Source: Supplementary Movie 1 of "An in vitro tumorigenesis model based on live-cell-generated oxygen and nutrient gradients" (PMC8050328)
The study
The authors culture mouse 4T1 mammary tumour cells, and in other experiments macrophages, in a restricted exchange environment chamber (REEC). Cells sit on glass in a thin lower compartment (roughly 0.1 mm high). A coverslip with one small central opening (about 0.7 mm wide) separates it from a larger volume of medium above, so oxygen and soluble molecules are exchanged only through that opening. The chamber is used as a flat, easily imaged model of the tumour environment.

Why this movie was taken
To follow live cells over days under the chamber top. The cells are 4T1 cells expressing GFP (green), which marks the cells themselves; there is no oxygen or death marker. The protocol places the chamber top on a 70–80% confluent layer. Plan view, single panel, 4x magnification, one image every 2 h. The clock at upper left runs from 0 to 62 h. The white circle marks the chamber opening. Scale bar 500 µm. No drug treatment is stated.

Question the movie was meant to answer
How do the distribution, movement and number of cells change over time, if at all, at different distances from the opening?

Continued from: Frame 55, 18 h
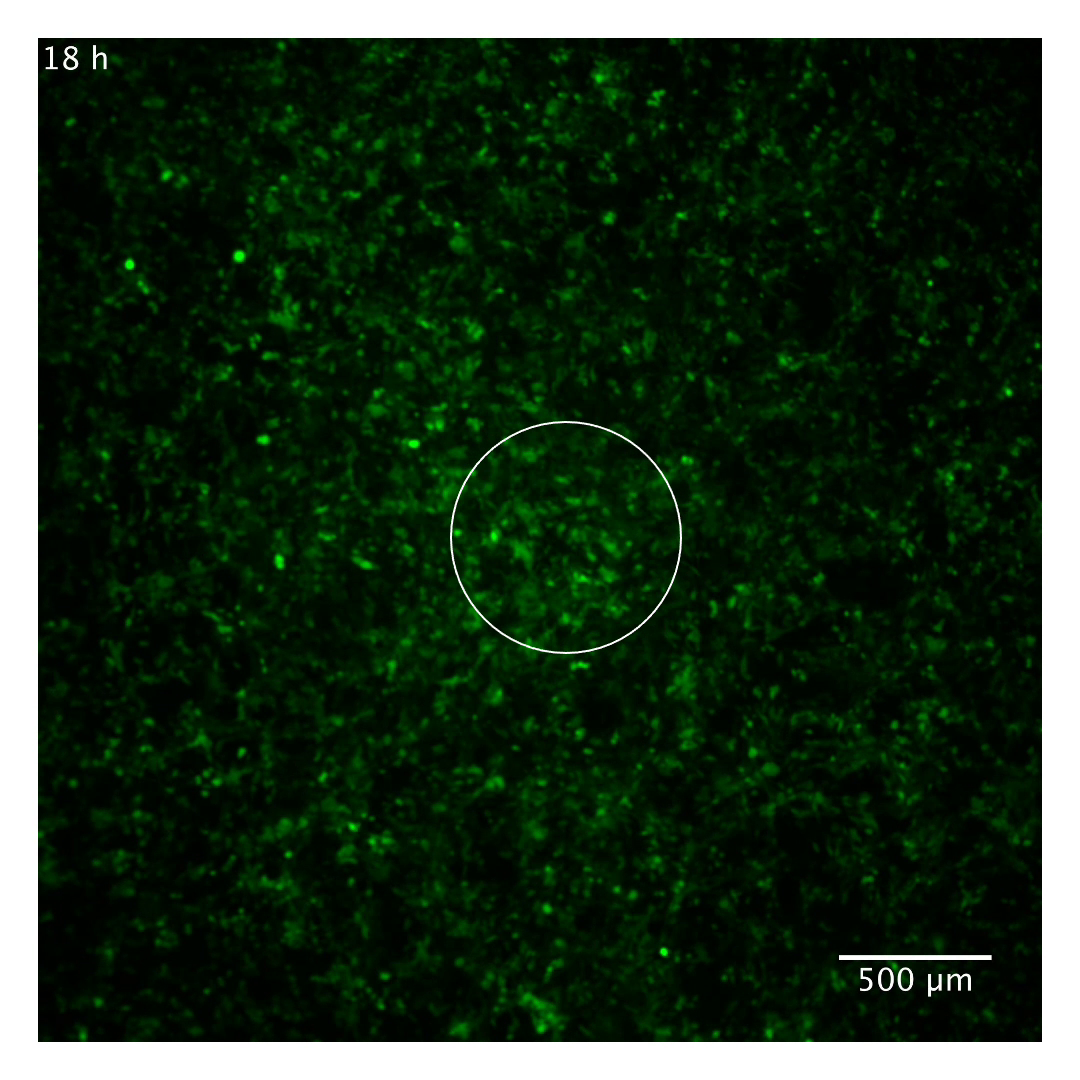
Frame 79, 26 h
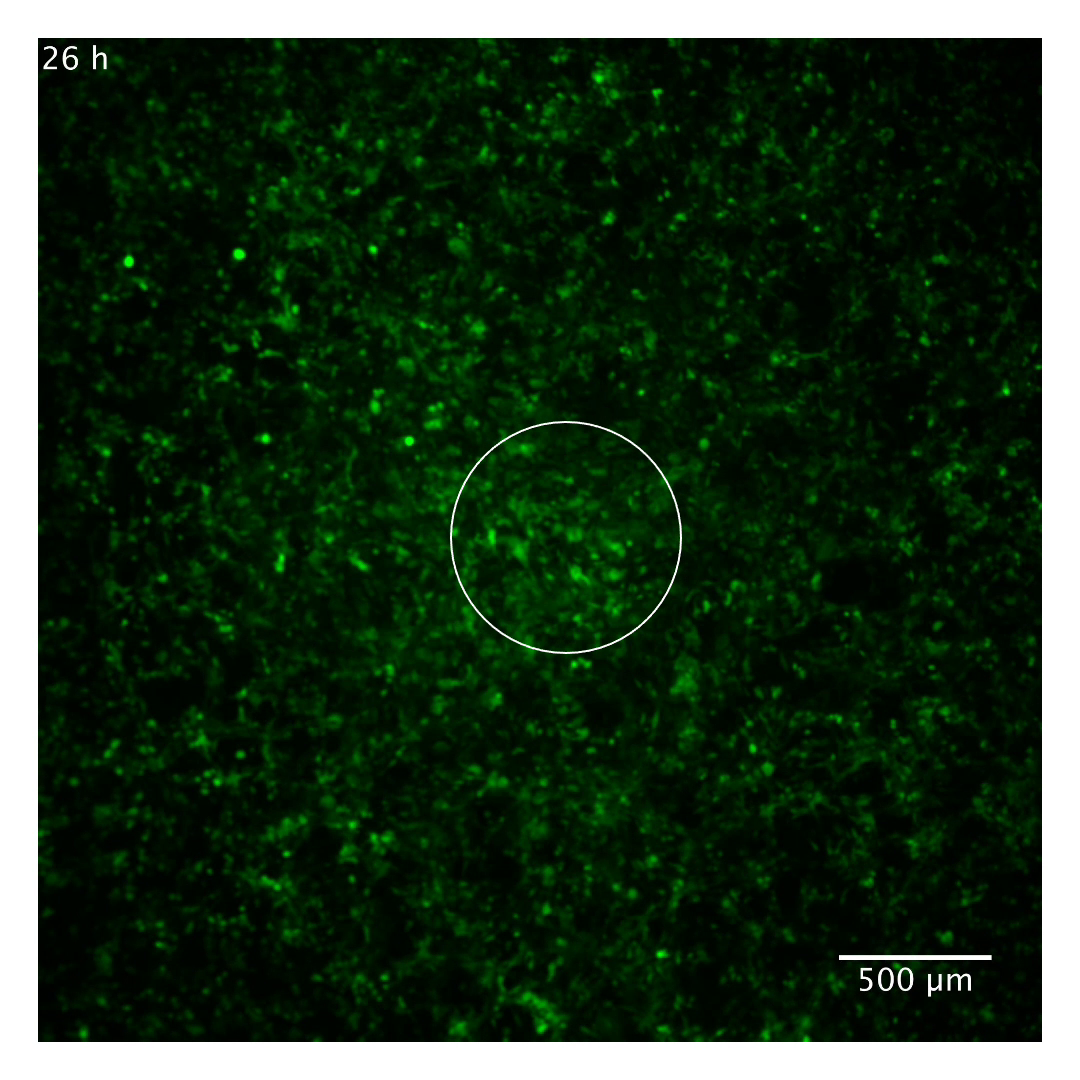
The 4T1 cells beneath the opening continue to rearrange, while the outer layer largely holds its pattern. Under the opening, neighbours change shape and contacts over successive 2 h steps, and by 26 h many slender, overlapping cells form a fairly continuous sheet. That sheet is also spreading slowly: cells at and just beyond the rim move outward by roughly 5–15 µm in 8 h, as crowding, division or crawling beneath the opening would produce, though individual divisions cannot be followed here.

Farther out, clusters and gaps recognisable at 18 h remain, including a large cell-poor gap between the opening and the field edge. Well-fed 4T1 cells typically double in less than a day, so crawling and division should have closed many such gaps; persistence suggests that both are suppressed, probably to conserve ATP under poor exchange. Two bright compact cells far out still neither divide nor vanish, while another bright one appears nearer the opening, perhaps by rounding.

Losses have not become widespread, and restraint describes most outer cells better than death, though retained GFP does not prove viability. Cells about 500–700 µm beyond the rim edge inward by only about 5 µm, similar on all sides: a slow pull or drift rather than a stream.

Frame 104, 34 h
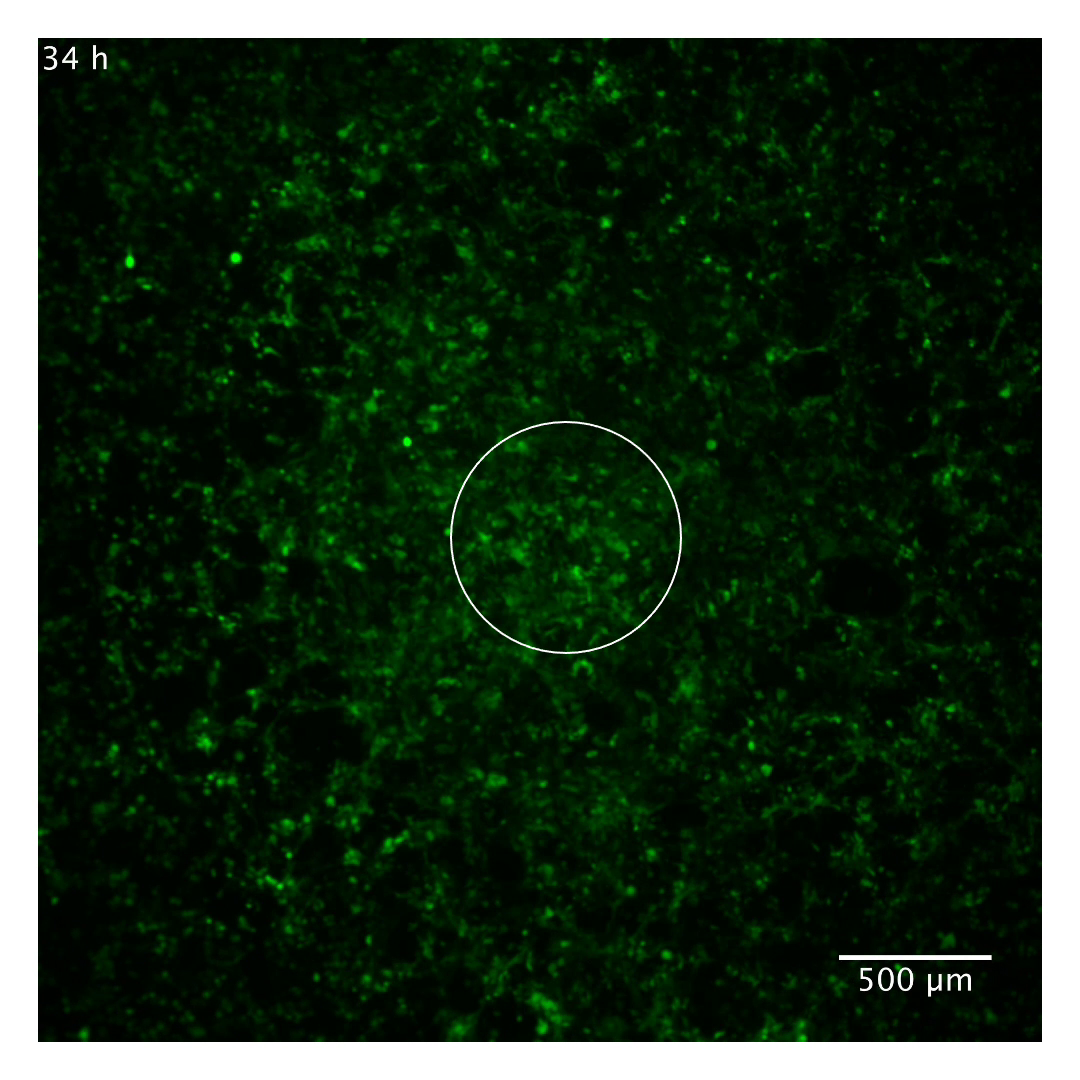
The outer 4T1 layer is no longer just holding still: on one flank it starts to pull inward and tear, while cells beneath the opening remain a connected, rearranging sheet. Cells about 550–700 µm beyond the rim on that flank move toward the opening by roughly 35 µm over these 8 h, mostly after 28 h; those at similar distance on the other sides move about 15 µm or less. Nearer the rim, cells drift about 10 µm the other way, so the layer is beginning to converge between the two.

Rounded cell-poor gaps sharpen or open in the outer layer, most clearly by 32–34 h, with cells and thin strands left along their borders. That shape fits neighbours pulling apart as some move or contract inward and adhesion to the glass weakens; some cells may also die or detach. In other work, mammary epithelial cells confined under a coverslip crawl toward oxygen (PMC6208388), so directed migration up a gradient is as plausible here as passive retraction under tension; GFP reports neither.

One bright cell outside the rim spreads and dims by 32 h and is almost gone at 34 h, leaving no obvious daughters; the bright cell closer to the rim persists undivided, making mitosis unlikely there. My 26 h emphasis on simple restraint now looks incomplete.

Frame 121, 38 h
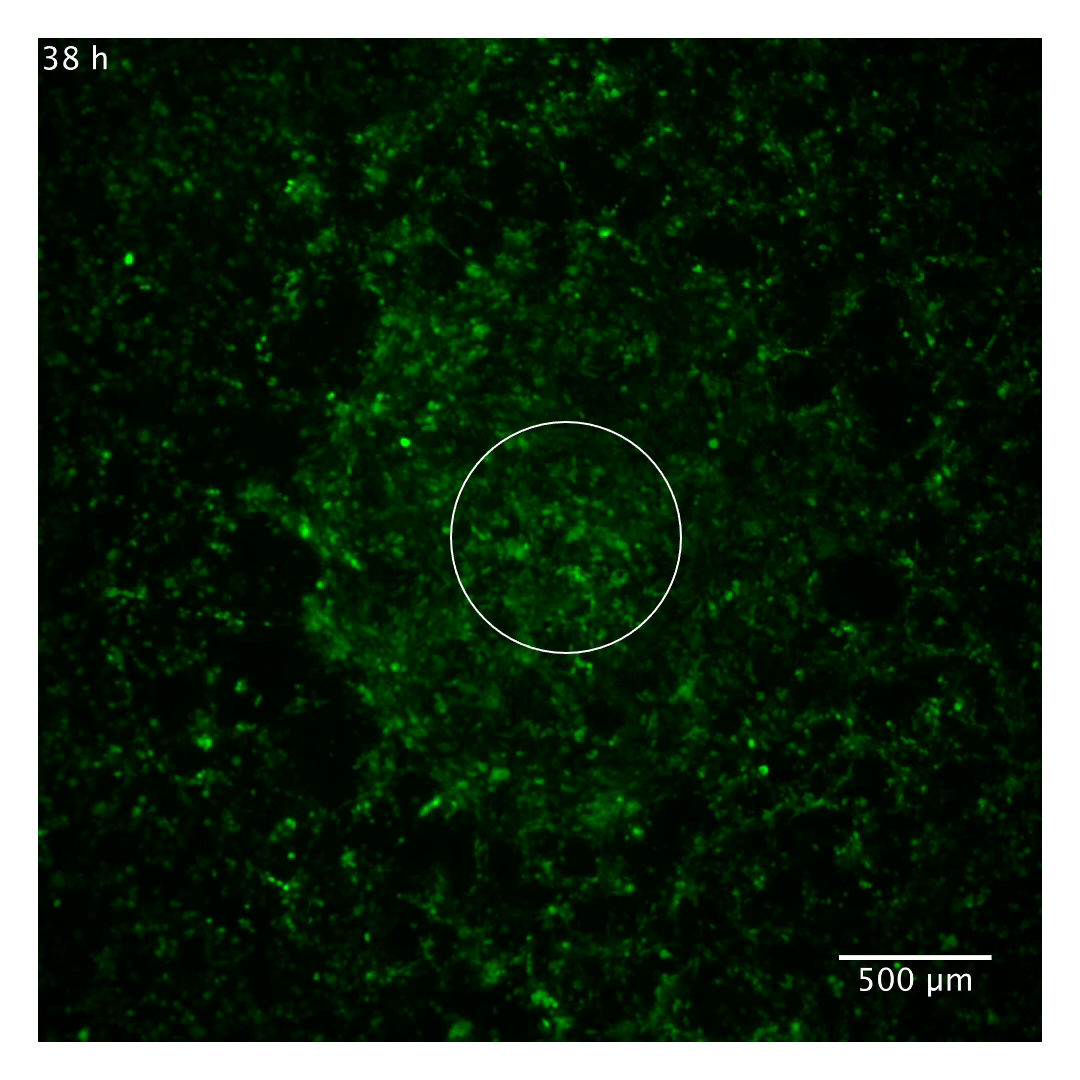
The 4T1 layer is separating into a continuous central sheet and a sparse periphery, and its outer cells are moving inward as a group. Within 4 h, scattered gaps on one flank merge into a crescent almost free of cells, leaving a sharp border roughly 450–500 µm beyond the rim. Behind and beyond that border, recognisable groups on this flank shift inward by about 35–70 µm, near 10 µm/h and faster farther out; groups at similar distance elsewhere move some 10–30 µm the same way. The edge brightens locally, as expected if cells are bunching up. The crescent therefore opens at least partly because its cells leave, though some may also die or detach.

Movement that is coordinated over hundreds of micrometres could be cohesive cells contracting by actomyosin as grip on the glass fails, or collective crawling up an oxygen or nutrient gradient, as reported for breast tumour cells confined under glass (PMC9667613); this movie cannot separate them. Cells at and just beyond the rim instead drift a few micrometres outward, so the inward flow does not reach the opening.

The opposite flank remains patchy without a matching border, so distance alone does not set the edge. One far bright cell fades by 36 h and is gone by 38 h, consistent with some peripheral loss.

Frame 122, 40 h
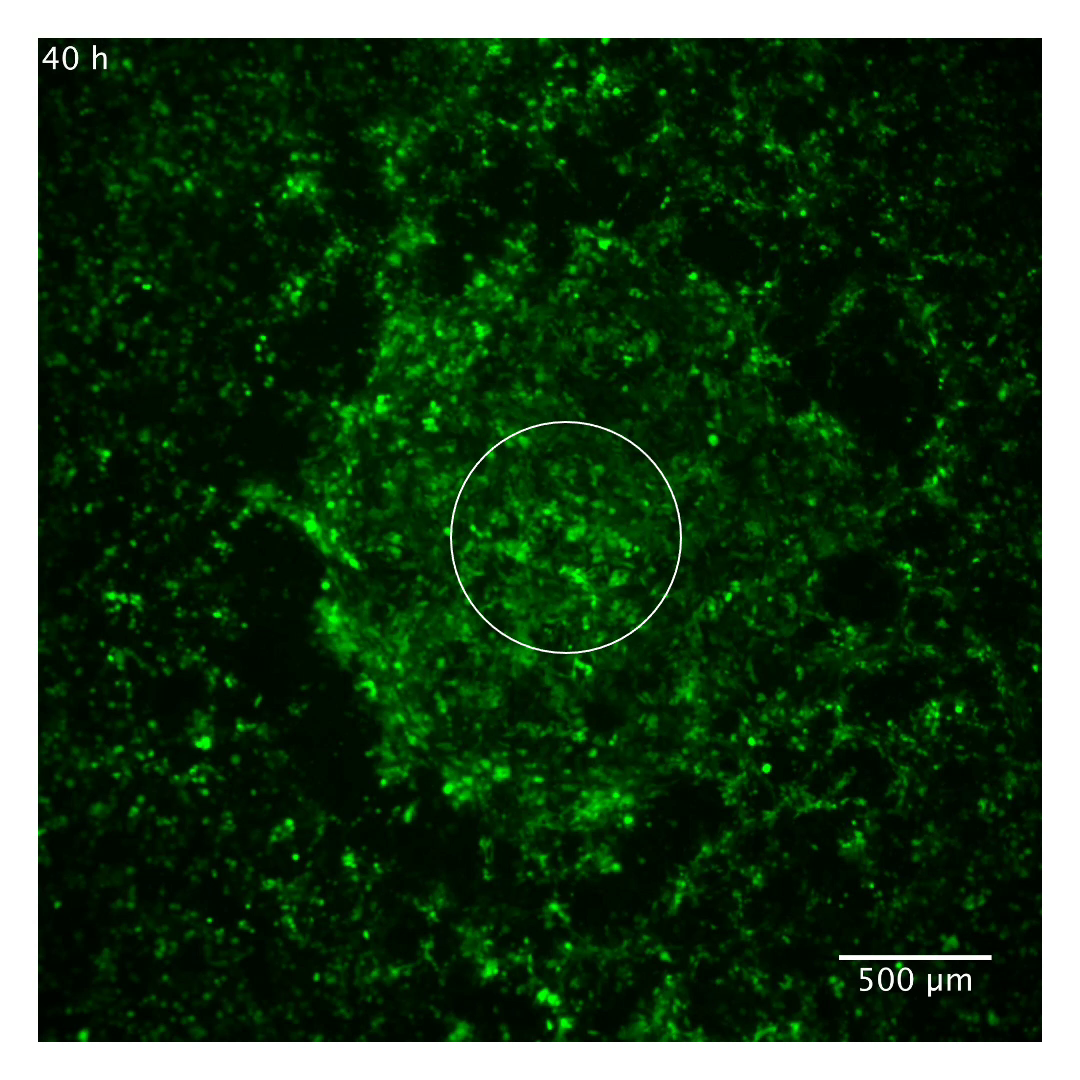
The central 4T1 sheet is now withdrawing from much of its perimeter, leaving an island around the opening. On the flank that led, its margin moves inward by up to about 50 µm in 2 h and the cell-poor crescent lengthens around it. Elsewhere gaps widen and join, and cells on the opposite flank gather into a rough edge about 600 µm past the rim. That weakens my one-sided picture at 38 h: the border is uneven but increasingly encircling, as a diffusive supply limit would predict.

The inward movement is not confined to the edge. Recognisable groups 450–700 µm beyond the rim shift about 10 µm on average within this 2 h, with smaller inward shifts nearer in; the motion dies out about 250 µm beyond the rim and becomes a slight outward drift at the opening. Cells are thus crowding into the band between, whether drawn by contraction or crawling up a gradient.

Two long-lived bright cells, one far out and one nearer the rim, disappear as bright round objects without evident daughters; lysis or detachment is likely, although a dim elongated cell lies where the nearer one was, so it may have respread. The field-wide GFP rise probably reflects display rescaling after their loss, rather than new GFP or growth.

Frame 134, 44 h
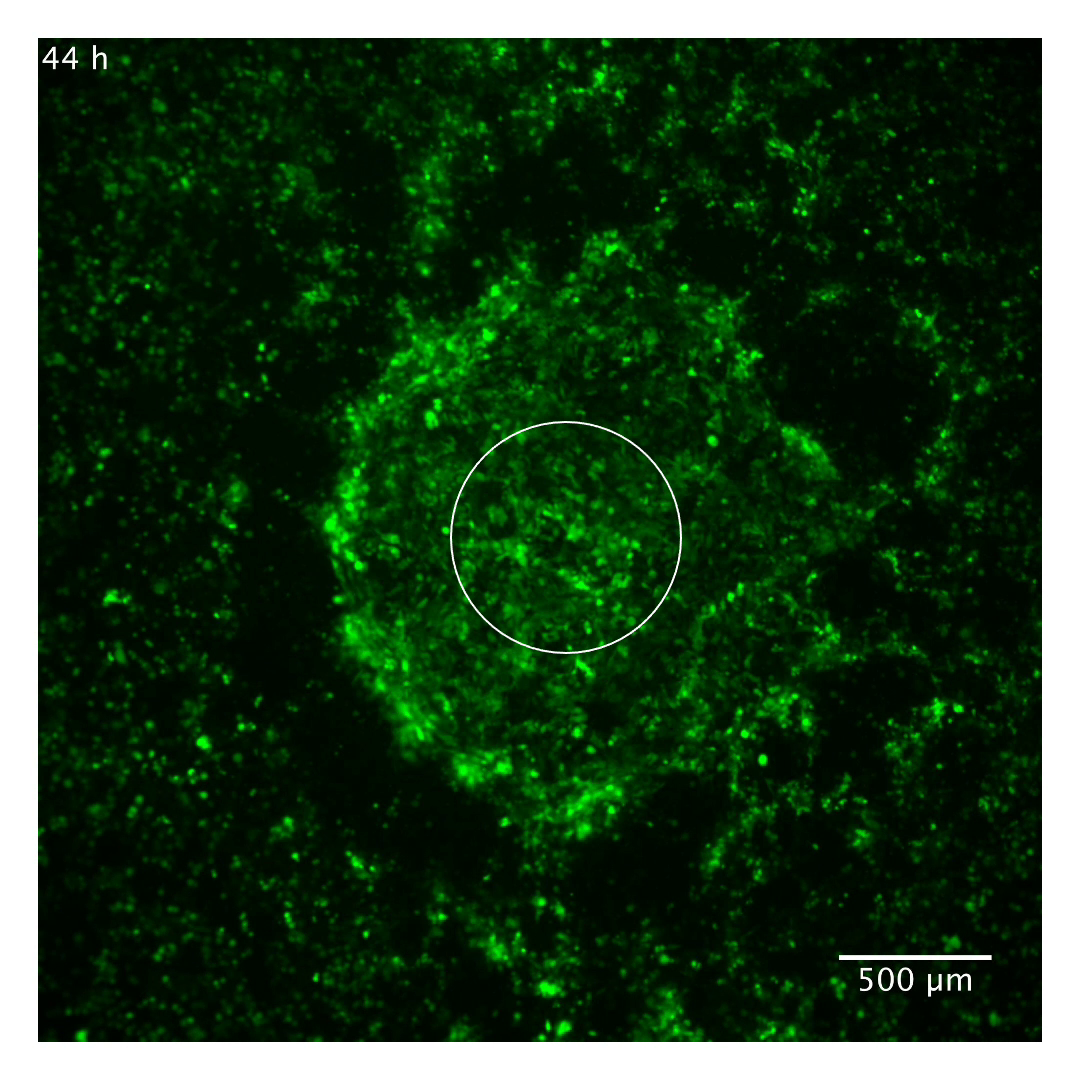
The surviving 4T1 sheet is pulling itself into a more compact, smoother-edged island as its connections to the periphery break. On the flank that led, the tongue of cells still reaching outward at 40 h is gone from the margin by 42 h; between 42 and 44 h a neighbouring bridge to outer cells parts and the adjoining edge draws in by roughly 50–100 µm.

Inward movement runs through the outer few hundred micrometres of the sheet: groups 350–500 µm beyond the rim move in by some 15–35 µm in 4 h on most sides, while those at and beneath the opening drift about 10 µm outward. The edge becomes a dense, GFP-bright band while the interior does not brighten comparably, which display rescaling cannot explain; cells converging from outside, against a sheet that is itself spreading, are probably crowding or piling up there. Slender cells lie along part of this edge, fitting actomyosin tension smoothing a cohesive margin, although collective inward crawling could do much of the work.

The cell-poor zone now nearly encircles the island, about 400–600 µm past the rim, but one sector remains ragged and linked by strands. Beyond it, many cells persist as dim, separate dots, probably rounded and weakly attached; GFP cannot say whether they live.

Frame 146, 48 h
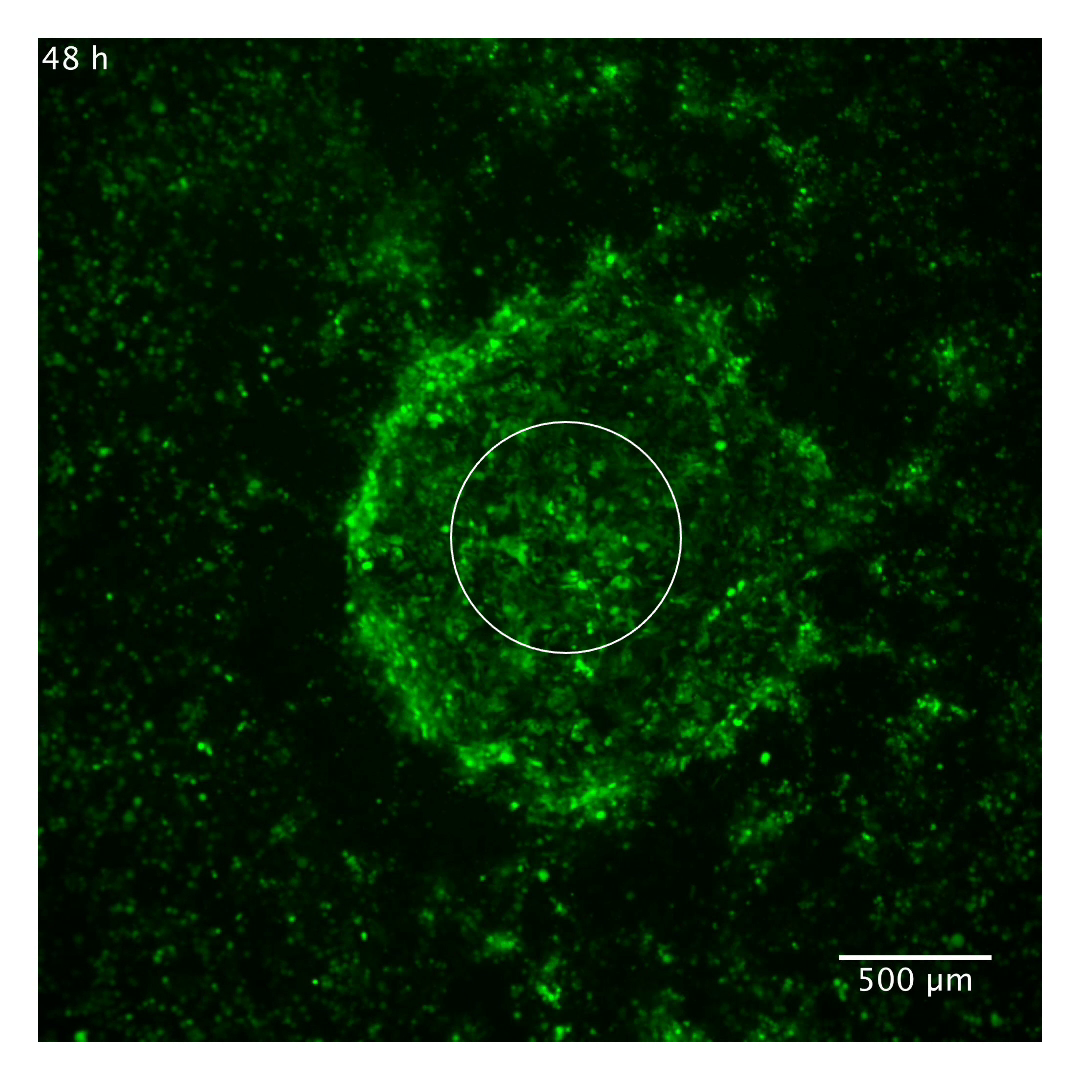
The 4T1 sheet is still tightening into an island, while cells beyond it lose their hold on the glass. On the flank that led, the margin draws in by roughly 70 µm over 4 h and its GFP-bright band becomes narrower and smoother. Landmark cells nearer the opening shift much less, so crowding and contraction stay mostly marginal. The ragged sector is now consolidating into an edge too, though a few strands remain on that side.

Just outside the island, a column of cells becomes a blurred patch displaced by well over 100 µm between 44 and 46 h, then barely moves by 48 h. That jump is too fast for ordinary group crawling; a weakly attached raft probably peeled free and recoiled or drifted, lifting out of focus. Passive detachment therefore helps make the cell-poor zone, beyond the death and active retraction I stressed earlier. Small gaps in the island's interior suggest thinning as cells gather at the edge, but loss there is also possible.

